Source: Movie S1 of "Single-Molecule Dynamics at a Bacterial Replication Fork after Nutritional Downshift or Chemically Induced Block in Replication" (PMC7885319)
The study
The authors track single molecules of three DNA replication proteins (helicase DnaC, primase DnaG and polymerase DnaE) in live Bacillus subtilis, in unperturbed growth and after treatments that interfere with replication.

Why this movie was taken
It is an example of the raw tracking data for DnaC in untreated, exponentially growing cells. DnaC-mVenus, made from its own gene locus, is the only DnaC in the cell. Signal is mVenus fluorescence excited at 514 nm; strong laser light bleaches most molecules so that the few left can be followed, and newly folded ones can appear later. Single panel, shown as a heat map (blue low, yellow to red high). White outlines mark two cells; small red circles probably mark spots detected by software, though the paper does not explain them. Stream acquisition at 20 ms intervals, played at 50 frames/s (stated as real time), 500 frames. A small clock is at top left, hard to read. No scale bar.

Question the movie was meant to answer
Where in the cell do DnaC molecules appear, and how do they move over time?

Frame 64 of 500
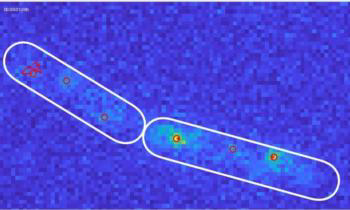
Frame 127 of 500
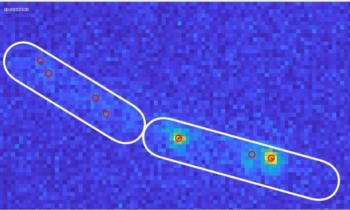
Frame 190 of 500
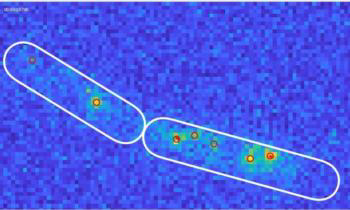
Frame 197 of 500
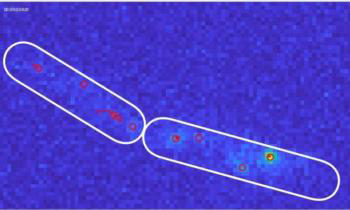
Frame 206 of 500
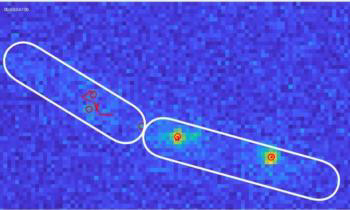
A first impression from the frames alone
The 'mostly mobile' neighbour may hide the same two-site layout as the fork-bearing cell. The earlier notes treated outer-pole DnaC in the neighbour as shifting. Across the contact sheets, however, detections return to nearly one place about a fifth of the way in (for example frames 43, 58, 86, 100, 115, 127, 243, 279, 286 and 342), with a distinct focus at 58 and compact tracks at 15, 58 and 86. The later mid-cell focus lies about two thirds along, and that region was also lit at 15, 190 and 342-343. By eye, these fractions nearly match the two sites of the fork-bearing cell when both cells are measured in the same direction along the chain. Inference: the neighbour may have two forks or replisome pairs whose helicases are mostly dark and seen only now and then, rather than no forks. Alternatively, DnaC may collect in two nucleoid lobes without binding forks. Positions are my estimates from sampled panels.

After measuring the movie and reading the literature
Dimmer neighbour cell also shows two helicase sites
In one bacterial cell that seems to hold only drifting DNA-unwinding proteins, they keep stopping at one spot near a fifth of its length and in a looser zone near two thirds, both already visible in the paper's summed image; whether DNA is being copied there was not tested.

What cannot be settled comes first. Calling these sites replication forks needs a fork marker, a DNA stain and many cells. The movie offers none: there is one neighbour cell, and no second DnaC movie. Two statistical tests also came out weakly.

What is seen, in 1 of 1 neighbour cells: the software's marks, located in all 500 frames, pile up at 0.21 and 0.63-0.64 of the cell's length. The peaks hold 94 and 124 marks. Molecules simulated diffusing in two broad lobes gave at most 34 and 47 at the paper's mobile rate, and 53 and 58 at its slow rate. Compact stays last up to about 1.3 s. The first reader's observation is therefore real.

The two places are not equally firm. The outer one, defined in frames 1-135, comes back about 1 px away in frames 136-500, and the held-out counts are matched by only about 1% of positions in its lobe. The mid one shifts about 7.6 px, roughly 0.2 um, between halves of the movie, and 9-14% of positions do as well in those held-out frames. It is a zone: one wandering site, or two close ones. Further stays lie elsewhere, and when tracks are merged into 20 episodes, only 8 fall in the best two discs (p = 0.07). The fluorescence with marks masked shows two broad humps, so a nucleoid-like haze probably underlies the stops.

The claimed match with the other cell is weaker than it looked. That cell's outline overshoots its body; rescaled, its main sites lie near 0.21 and 0.74, with a third at 0.29, against about 0.18 and 0.64 in the neighbour.

The most likely cause is ordinary: fork regions seen through few lit helicases, about 70%. This is inferred from the paper's statements that all cells can be expected to be replicating, that DnaC and DnaX foci colocalize in 80% of cases, and that long DnaC dwells average 1.45 s. That helicases there are 'mostly dark' is not shown; bleaching, focus or loading could each make the cell dim.

The finding is already printed. Fig. 3B sums a movie of this same pair and shows both neighbour spots, unremarked in the text. Two-site replisome layouts are known (PMC5293282), and PMC11352351 supplies the marker: DnaC confined at DnaX-marked forks in over 78% of cells. Only the measurements in one cell are new.

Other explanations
1. DnaC in two nucleoid lobes without forks, about 12%. FOR: two broad intensity humps; multilobed nucleoids in this strain, other cells. AGAINST: peaks of 94 and 124 exceed every simulated diffusion; the outer spot returns to within 1 px. It likely explains the haze.
2. A few long stays at arbitrary DNA sites, about 16%. FOR: episode p = 0.07; off-site stays; mid peak moves 7.6 px between halves and fails held-out. AGAINST: outer site passes held-out both ways (0.9%, 1.2% of lobe positions). This rival is more open for the mid zone.
3. Overlay or tracking artefact, about 2%. AGAINST: bright focus in frame 414, masked intensity, separately rendered Fig. 3B.
4. Mid zone is one site that wanders, or two neighbouring sites: undecided. Fork-cell foci are much steadier over the movie.
Separate point: identical fractional layout in both cells is not supported.

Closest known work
PMC7885319 (source, opened in part): Fig. 3B plots the same spots in the same cell without measuring them; nearest result.
PMC11352351 (opened passages): 1-2 DnaX-CFP foci per cell and DnaC-mNeo confined at forks in more than 78% of cells within 20 s. Same approach, with the fork marker missing here.
PMC5293282 (opened passages): DnaN foci at midcell or quarter positions, the latter re-initiated replisome pairs about 0.45 cell lengths apart; here 0.43. Differs: DnaN, slow growth, and foci not seen to vanish and reappear in place.
PMC5305214 (opened passages): 41% of DnaC factories hold 6 molecules, 59% hold 12; counts, not recurrence over seconds.
LEFT AS NEW: only the measurement in one cell (positions, held-out recurrence, outline correction); no new biology.

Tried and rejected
A fixed-threshold mark detector gave 3831 marks outside the cells; replaced. Lobe diffusion was rejected as the source of the peaks, not of the haze. Identical fractional layout rejected. A single fixed mid site was not supported by split halves. Merged-episode clustering was borderline. Duplicate-frame check found none. The per-frame display rescaling prevents comparing absolute brightness. The simulation used 5 molecules with a 15-frame mean lifetime, one choice only. The held-out percentages come from all positions in one cell and are descriptive ranks, not independent-sample p values. DnaG mark map has grid noise and was not counted.

